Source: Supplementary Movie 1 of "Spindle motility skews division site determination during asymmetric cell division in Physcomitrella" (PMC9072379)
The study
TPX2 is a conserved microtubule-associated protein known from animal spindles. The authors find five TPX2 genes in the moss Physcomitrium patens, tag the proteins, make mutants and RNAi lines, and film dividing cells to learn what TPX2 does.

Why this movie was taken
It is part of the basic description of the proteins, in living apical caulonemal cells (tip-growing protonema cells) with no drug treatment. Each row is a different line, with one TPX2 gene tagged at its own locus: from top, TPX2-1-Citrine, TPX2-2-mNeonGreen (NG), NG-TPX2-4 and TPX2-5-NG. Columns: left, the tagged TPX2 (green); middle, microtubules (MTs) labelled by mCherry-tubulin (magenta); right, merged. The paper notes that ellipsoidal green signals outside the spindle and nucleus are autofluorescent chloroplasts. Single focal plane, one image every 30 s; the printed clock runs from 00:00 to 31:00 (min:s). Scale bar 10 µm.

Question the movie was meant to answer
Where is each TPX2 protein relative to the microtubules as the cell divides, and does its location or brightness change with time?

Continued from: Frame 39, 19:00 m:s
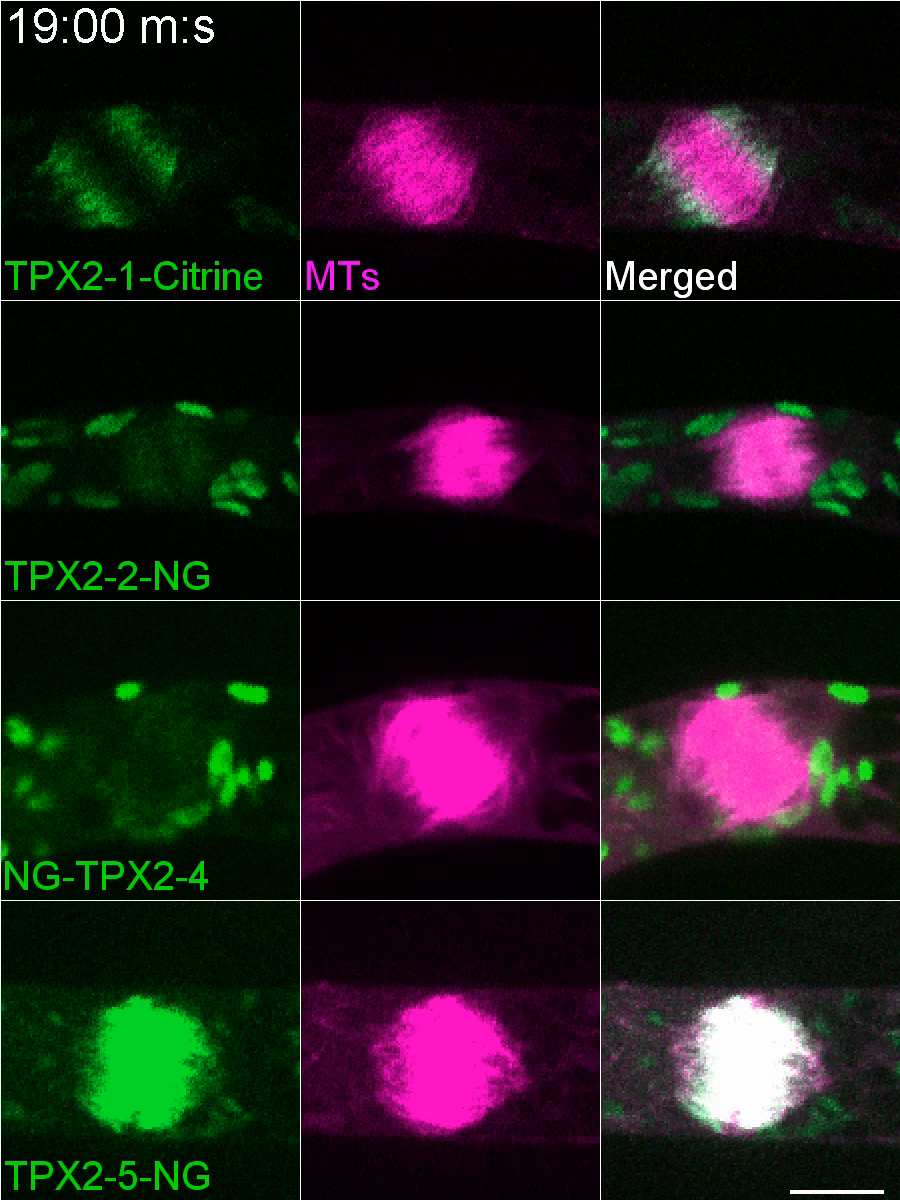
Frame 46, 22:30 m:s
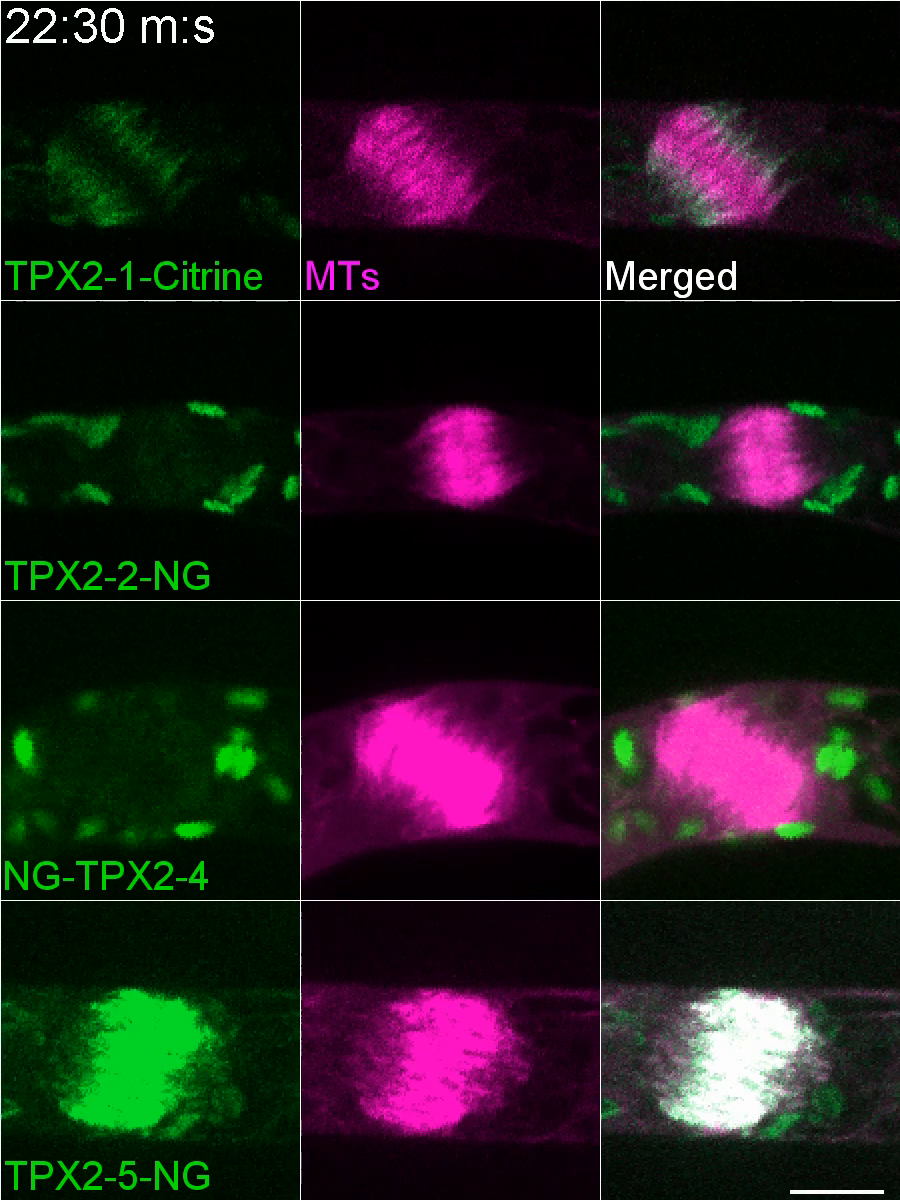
The phragmoplasts now widen toward the side walls, adding microtubules at their margins so the cell plate can span the cell. The TPX2-1 and TPX2-4 arrays stretch along their tilted division planes, and the TPX2-5 array shears the other way. The tilt probably sets up the oblique cross-walls typical of caulonemata. The TPX2-2 array stays nearly transverse and already almost reaches both walls, with perhaps a faint tubulin-poor line at its equator from about 21:00. None has clearly hollowed into a ring, so microtubule loss behind the advancing margin is not yet evident.

The arrays also loosen into parallel bundles with ragged distal ends, clearest for TPX2-5 after 21:00. TPX2-5 still coats these bundles strongly, including across the equator. TPX2-1 keeps its distal bands and midzone gap, which narrows to about 3 µm as the array shortens along its bundles, but dims; that could be gradual unloading or loss, or bleaching. TPX2-2 fades from about twice its cytoplasmic level to only slightly above it, and TPX2-4 shows no enrichment, both on still-dense microtubules, so their departure is not explained by loss of the array.

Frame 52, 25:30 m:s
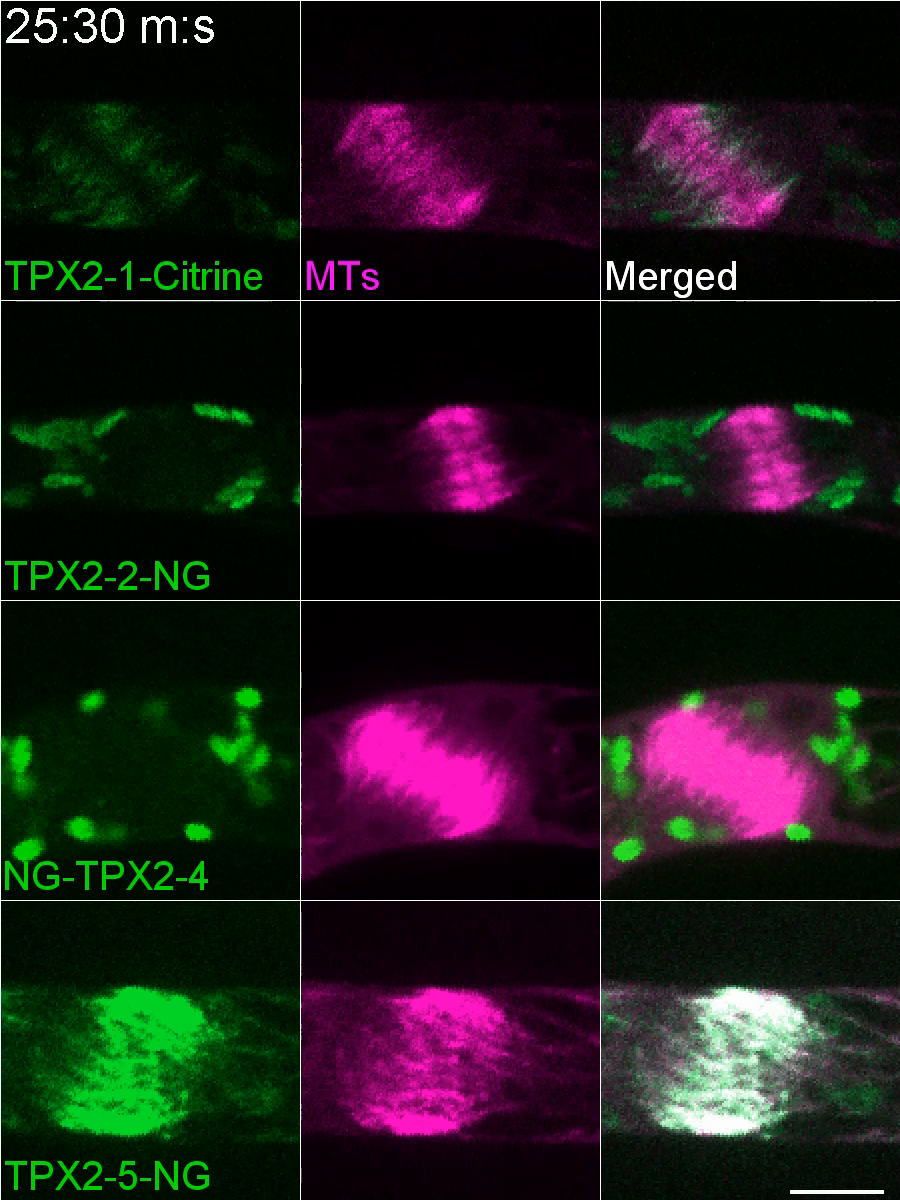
The phragmoplasts begin clearing microtubules from their older centres while keeping them near the side walls, the inside-out turnover expected as a cell plate matures from the middle outward. It is clearest in the TPX2-5 cell, whose solid array opens into separate bundles from about 23:30, leaving two dense margins by 25:30. The TPX2-1 and TPX2-2 cells thin similarly from about 24:00, with the TPX2-2 centre down to roughly 80% of its margins by 25:00. Because the margins stay bright, bleaching alone cannot explain this.

In the TPX2-2 cell, the faint equatorial line becomes definite from 23:00–23:30 and persists as the array shortens and thins, probably marking the cell plate or its plus-end zone. The TPX2-4 array shortens through its middle, but display saturation could hide internal loss.

TPX2-5 thins with the central microtubules and stays on surviving bundles, so here its loss follows the array. TPX2-1 fades to faint distal strands flanking a weak midzone gap. TPX2-2 now reaches the cytoplasmic level, and TPX2-4 remains without enrichment. Oblique cytoplasmic microtubules also become clearer beside the TPX2-5 phragmoplast, probably an interphase network re-forming.

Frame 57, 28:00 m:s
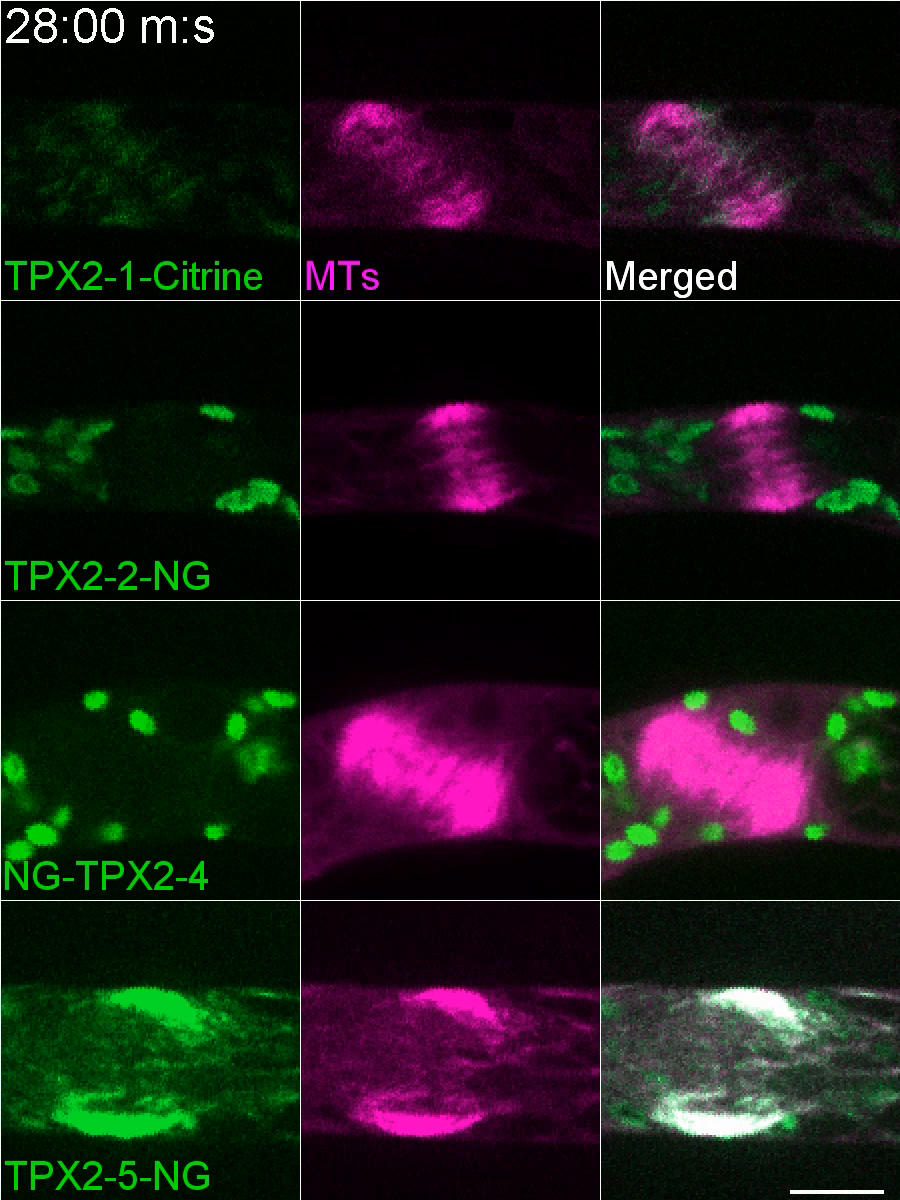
The phragmoplasts now become peripheral arrays, probably rings seen in section, dismantling central microtubules where the cell plate is presumably most mature while keeping those that serve its growing edges. The TPX2-5 cell is furthest along: most of its central bundles disappear between 25:30 and 27:00, leaving two lens-shaped caps against the side walls, offset along the tilted division plane. The TPX2-1 and TPX2-2 arrays also thin centrally, to little more than half their marginal signal by 28:00. The TPX2-4 array narrows at its waist and dimmer streaks open inside it, so its internal loss is now real despite saturation.

TPX2-5 concentrates on the caps without a visible equatorial gap, and also marks some strands running along the cell beside the phragmoplast. Its cytoplasmic level rises as the array is taken apart, probably because released protein returns to the pool, although new synthesis could contribute. It therefore probably stays competent to bind microtubules as the interphase network returns, rather than being cleared at mitotic exit. TPX2-1 fades further into weak, scattered strands and is not enriched on the bright margins, which argues for unloading or loss beyond array disassembly. TPX2-2 and TPX2-4 remain without specific enrichment.

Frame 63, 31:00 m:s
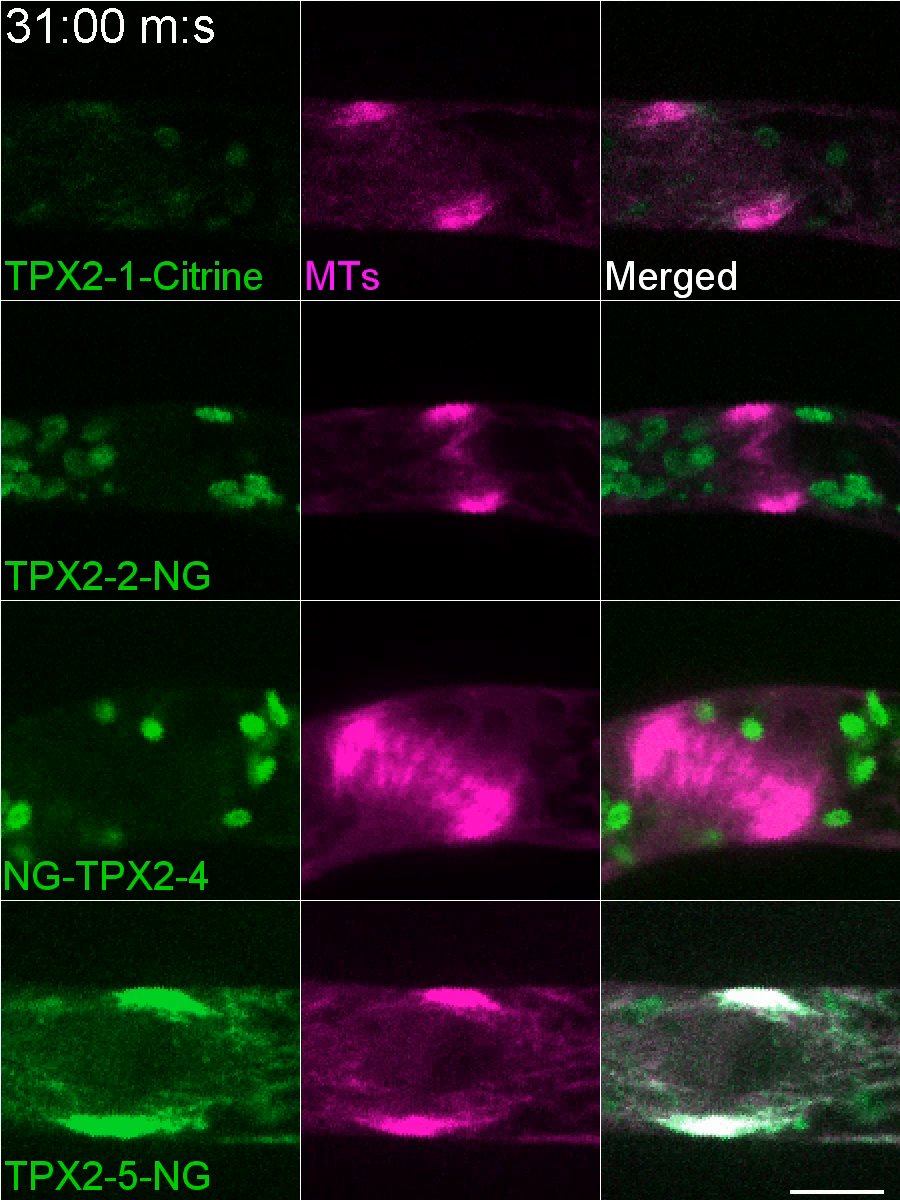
The cells continue clearing the phragmoplast interior and leave microtubules mainly at its leading margins, where the cell plate probably still has to join the side walls. The TPX2-1 cell loses most of its central bundles by about 30:00, leaving two compact, offset caps. The TPX2-2 cell goes on thinning steadily through the interval, its centre falling to about a third of its margins, which leaves caps joined by a few thin oblique strands. The TPX2-4 array lags: its interior opens into separate bundles between two dense margins. The same inside-out order in all four cells argues for regulated local disassembly.

In the TPX2-5 cell, the caps flatten and thin as though nearing completion. Between them, just to one side of the division plane, a dark rounded zone about 6 µm wide appears where central bundles have cleared, low in tubulin and TPX2-5; it may be a re-formed nucleus close to the new plate or a vacuole. TPX2-5 still marks the caps and cytoplasmic strands, and its cytoplasmic level keeps rising, so it outlasts the spindle. TPX2-1 falls to a trace near the caps, and TPX2-2 and TPX2-4 show no specific enrichment, so persistent strong binding in the late phragmoplast is particular to TPX2-5 among these four.

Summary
These moss cells divide without centrosomes by building, then remodelling, one microtubule array after another. At 00:00, microtubules encircled an intact nucleus, often focused on one side. Nuclear envelopes broke down between about 01:00 and 03:30, and lopsided arrays became bipolar spindles, displaced toward that focus and compact by 09:30. Anaphase probably began at about 10:30–11:00 in the TPX2-5 cell and 12:00–13:00 in the others, though chromosomes are unlabelled: spindles lengthened, and the TPX2-1 and TPX2-2 half-spindles visibly drew apart. By 16:00 the arrays were becoming phragmoplasts, keeping midzone microtubules and losing polar ones. Phragmoplasts packed (to 19:00), widened toward the side walls (to about 22:30), then lost central microtubules. By 31:00 three cells had mainly marginal caps, while the TPX2-4 cell still had internal bundles. This turnover probably follows a cell plate maturing outward.

The TPX2 proteins divided up this sequence. TPX2-1 joined prophase strands and marked both half-spindles. TPX2-2 and TPX2-4 bound the spindle weakly, peaked in anaphase and faded on the young phragmoplast. TPX2-5 loaded late and stayed on phragmoplast microtubules to the end.

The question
The movie answers this partly: clearly for TPX2-1 and TPX2-5, weakly for TPX2-2 and TPX2-4. TPX2-1 lies poleward of the densest tubulin (09:30), is brightest at 13:30–14:00, shifts to the distal phragmoplast edges (16:00–19:00) and fades to a trace by 31:00. TPX2-2 and TPX2-4 show faint two-zone spindle signals (09:30) that strengthen to 13:30–14:00; TPX2-4 falls to background by about 19:00 and TPX2-2 by 22:30–25:30. TPX2-5 is nearly diffuse at 09:30, strong on both array halves at 16:00, and on the surviving margins at 25:30–31:00. So location and brightness both change, and not simply with tubulin. One cell per line, chloroplast autofluorescence, saturation, different tags and possible bleaching prevent firm comparison of amounts.

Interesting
1. TPX2-5 loads abruptly at 10:30–12:30 onto microtubules that were already dense, just as its spindle lengthens. Its cytoplasmic level falls by about 40% by 18:00, while tubulin there changes little, and recovers as the phragmoplast is dismantled, which suggests recruitment and release of one pool. An anaphase-linked switch, perhaps Cdk-site dephosphorylation, could raise its affinity. I am confident of the timing, not the mechanism. Filming it with a chromatin marker, and mutating candidate phosphosites, would test this.

2. None of the four proteins is enriched in the prophase nucleus at 00:00. They may never accumulate there, or may leave before envelope breakdown, as reported for Arabidopsis TPX2 (PMC3808333). The absence is fairly sure for TPX2-1 and TPX2-5, less so for the dim lines. Filming from G2, with and without nuclear export inhibition, would distinguish these.

3. Oblique division planes seem to arise in two steps. The TPX2-1 and TPX2-4 spindles already tilt by about 15° and 30°, and their phragmoplasts tilt further; the TPX2-5 array is upright at 16:00 and gains a smaller, opposite tilt later. With single cells this is tentative and says nothing about gene effects. Myosin VIII and actin help guide moss phragmoplast expansion (PMC4171706), so volumetric imaging of many cells, with a cell-plate dye and actin perturbation, could test whether late guidance sets the final plane.

